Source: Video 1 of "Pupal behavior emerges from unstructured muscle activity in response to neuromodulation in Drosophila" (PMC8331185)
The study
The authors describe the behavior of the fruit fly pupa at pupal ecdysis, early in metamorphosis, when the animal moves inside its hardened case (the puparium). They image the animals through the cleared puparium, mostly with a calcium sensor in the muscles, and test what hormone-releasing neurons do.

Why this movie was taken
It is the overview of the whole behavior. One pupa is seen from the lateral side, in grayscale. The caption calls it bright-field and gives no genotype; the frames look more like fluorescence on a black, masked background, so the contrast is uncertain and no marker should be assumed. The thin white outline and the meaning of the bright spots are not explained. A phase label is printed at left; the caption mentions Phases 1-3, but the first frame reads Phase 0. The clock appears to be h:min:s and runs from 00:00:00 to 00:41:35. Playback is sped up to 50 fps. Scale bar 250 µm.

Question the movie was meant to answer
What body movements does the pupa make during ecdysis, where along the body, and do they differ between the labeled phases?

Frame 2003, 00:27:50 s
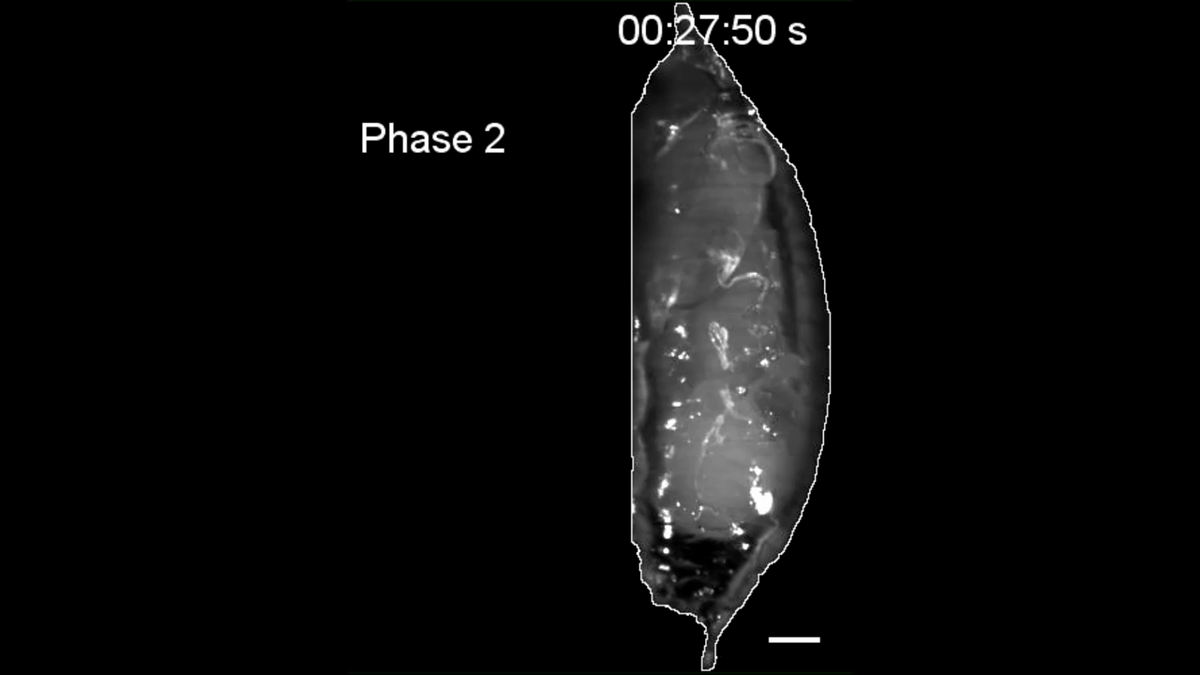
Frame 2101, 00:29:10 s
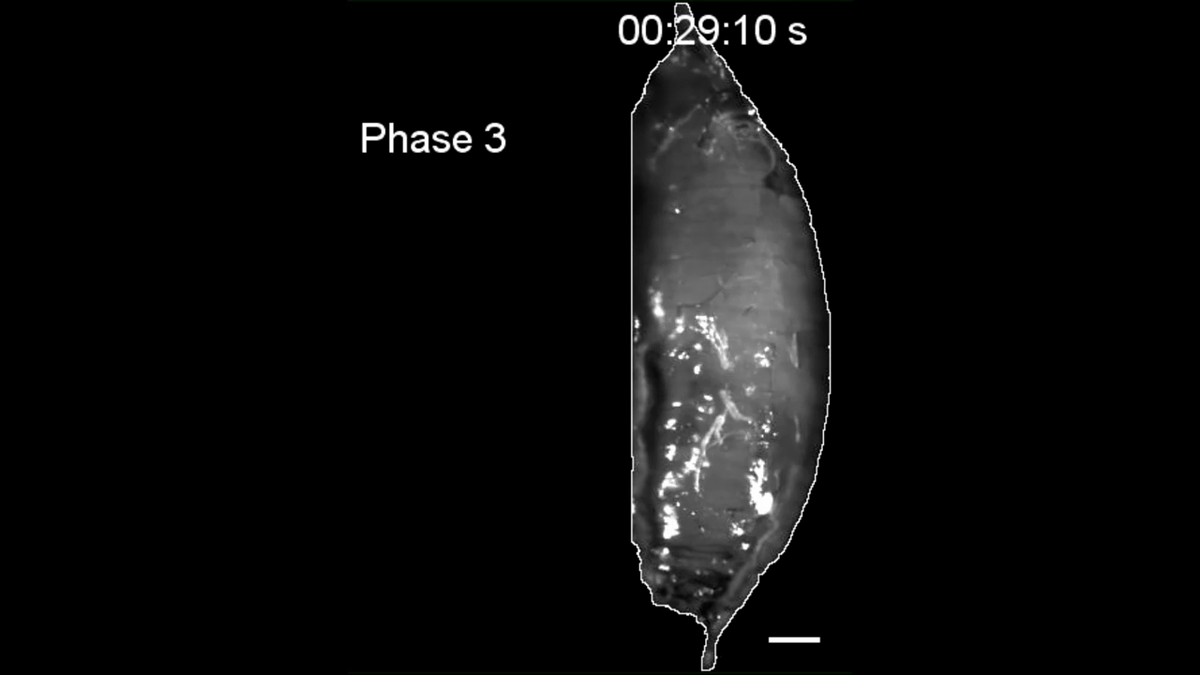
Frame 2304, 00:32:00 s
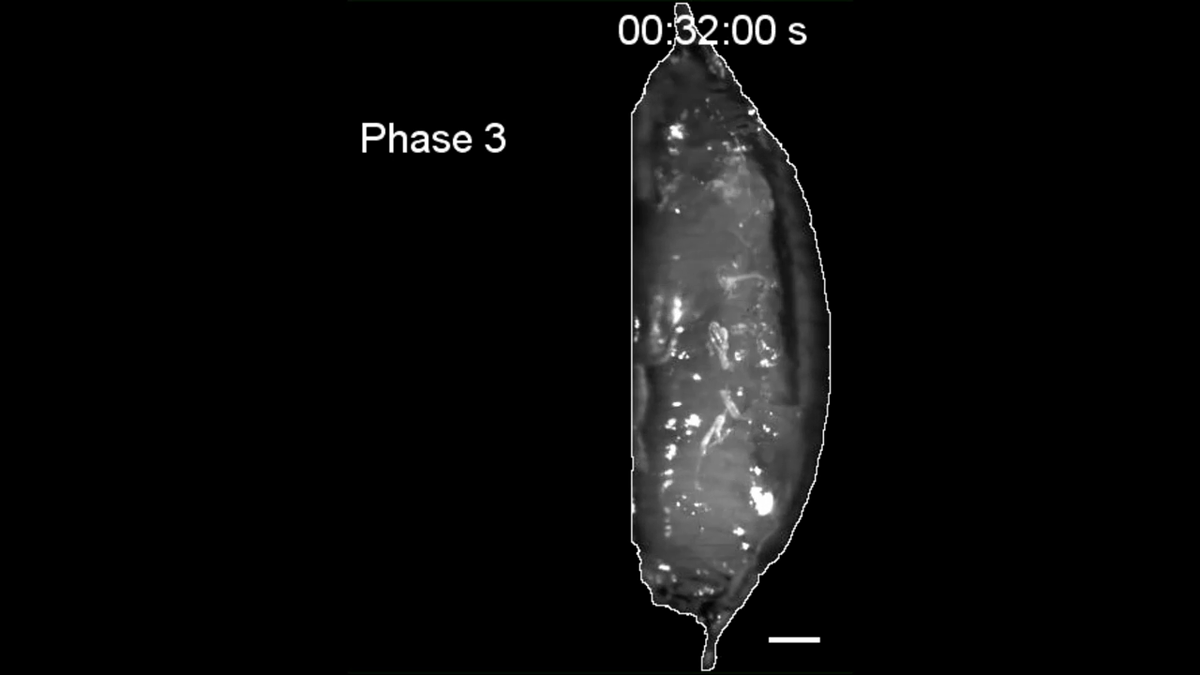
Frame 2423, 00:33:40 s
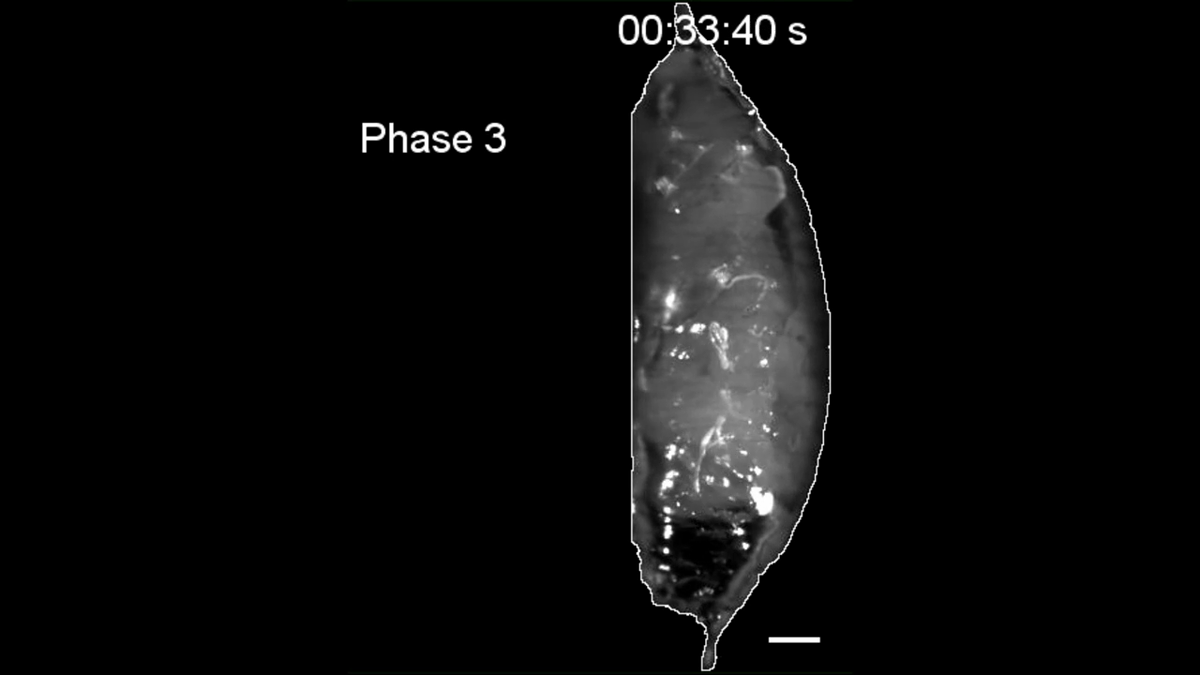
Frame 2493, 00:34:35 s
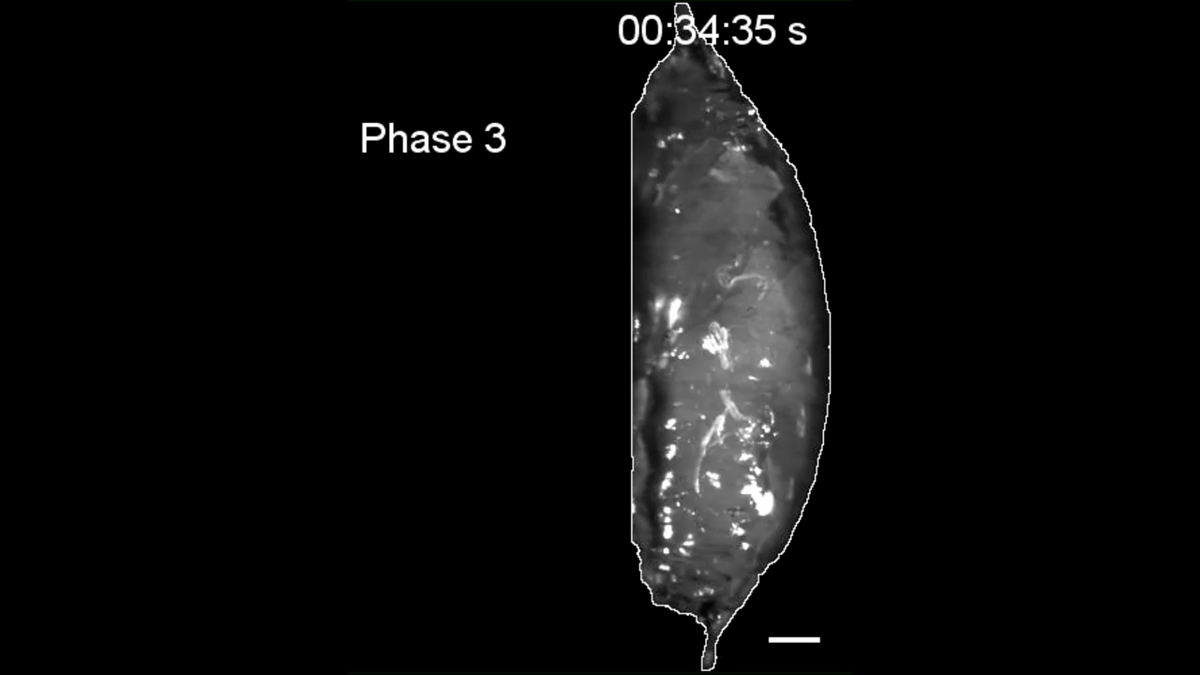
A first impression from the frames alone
A lasting front-end rearrangement at about 31:10 to 32:05, some nine minutes after Phase 2 begins. The front changes reversibly many times, but one step looks permanent. The curled strands seen near the front through Phase 2 and still at 30:55 are gone by 32:00, and a different cluster of bright spots takes their place. In later sampled frames (33:15 to 41:35) the old strand pattern does not return, though thin strands still appear at 36:05. The rounded lobe margin of 24:25 and 28:30 is replaced by an angular, square shoulder (34:30, 35:40, 38:00, 41:35). Inference: the anterior old cuticle or mouthpart lining slipped back for good, or a partly everted head made a second, lasting advance. Published timing puts head eversion 1 to 2 min after the Phase 2 switch (PMC4581697), so a lasting step this late would mean eversion and final cuticle clearance are separate events. A body rotation that brings a different surface into view is a serious alternative.

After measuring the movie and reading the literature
Front of pupa changes lastingly early in Phase 3
In one filmed fly pupa, the front end is rearranged two to three minutes into Phase 3 and does not return to its earlier look in the remaining ten minutes, probably because the body settles backward within the case as its movements change, although a roll of the body is not excluded and no sign of a second head advance was found.

First, the limits. This is one event in one pupa; no other movie opened can test it. Body roll is not excluded: between matched moments the left half of the front shifts 12 px sideways and the right half 4 px. Nothing in the film identifies the strands or the lobe.

A lasting change is nevertheless there. The front jumps within one 5 s image at 31:05-31:10 and again at 32:00-32:05; the second is the film's largest anterior change. With marks fixed to the case masked, 77 of 78 earlier and 123 of 127 later images resemble their own side more than the other, and none of 127 later images matches an earlier one at 0.60. The result survives removing the mask and using either half of the front, though the right half is weaker. The first jump alone is not decisive: in the minute after it only 6 of 10 images match the later side better.

The details differ from the first reading. The front does not settle but alternates between two states of about 1.2 to 2.4 min. The "new" spots are a fixed patch already bright for much of 26-29 min. A displaced strand returns at 33:20-39:20, and rounded and square margins occur on both sides. The lobe rests further back later, 80 to 165 um behind its 29-31 min position, but excursions overlap earlier ones, and one ridge track returns to its old place at 35 min.

The cause is untested. I favour a posture and air or fluid change early in Phase 3. The paper reports anterior compaction, air moving posteriorly then anteriorly, and 85 s bouts. Two points speak against a simple version: the Crunch that opens Phase 3 belongs at 29:10, not 31:05, and a front still for two minutes exceeds the usual rest of about 7 s. Early Phase 3 bouts alternate left-right, which also suits roll.

A second head advance is unlikely: the margin moves backward and the brightening reverses. The disorder expected of eversion is at 23:10-24:20, consistent with published timing.

The nearest paper opened describes blow fly pupae pushed backward by forward-moving gas. What remains new is the abrupt timing and ten minutes of non-return in one Drosophila pupa. Lateral and ventral films of more pupae, with head and old cuticle labelled, would settle it.

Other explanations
1) Body roll or bending showing another surface (about 20%, raised from 12). For: unequal sideways shifts, 12 px left half and 4 px right half; early Phase 3 bouts alternate left-right and the two later states would fit alternating sides. Against: a purely alternating roll should restore the old view, and 0 of 127 later images do at 0.60; a lasting roll is not excluded. Case-fixed spots and curled linings cannot report roll.
2) Late slip or folding of old cuticle or mouthpart lining (about 20%). For: strands crumple and move back within 5 s at 31:05->31:10. Against: a similar strand persists; retreat continues over three rests; nothing identifies cuticle.
3) A second lasting head advance (about 8%). For: the anterior brightens at 32:05 (44->60 grey levels) and a hook-shaped feature appears. Against: the brightening reverses at 34.5 and 37.3 min and the margin moves backward. The disorderly change expected of eversion is at 23:10-24:20; that this is eversion is inferred from published timing.
4) Splice, drift or scaling artefact (<2%). Outline and case-fixed marks stay put; no duplicate images.

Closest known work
Nearest: PMC5319339 (opened, blow fly X-ray video): gas moving forward forces the pupa backward until space opens at the front and the head everts; eversion from 39 to 55 min after the bubble shrinks. Same: backward set-back with anterior gas, staged late events. Differs: species, and there the set-back precedes eversion. PMC8331185 (source, opened): phases, movements and air displacement, no lasting step in what I read. PMC4581697 (opened, passages): head eversion 1-2 min after the swing switch, then about 10 min of swinging. What is left as new: the abrupt timing (31:05-32:05) and non-return over the remaining ten minutes in one Drosophila pupa. PMC5412940 and PMC8716061 seen in search only.

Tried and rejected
Simple front-edge tracks locked onto case-fixed marks. Unmasked template matching (checks without output, 12, 17) was partly driven by fixed spots. Lateral edge measurement failed, pinned at the search limit; sideways shifts by matching do not rule roll out. Ridge tracks jump between ridges; one returns to y about 118 at 35.2-35.6 min, the same as at 29-31, which speaks against a lasting set-back unless it is a different ridge.

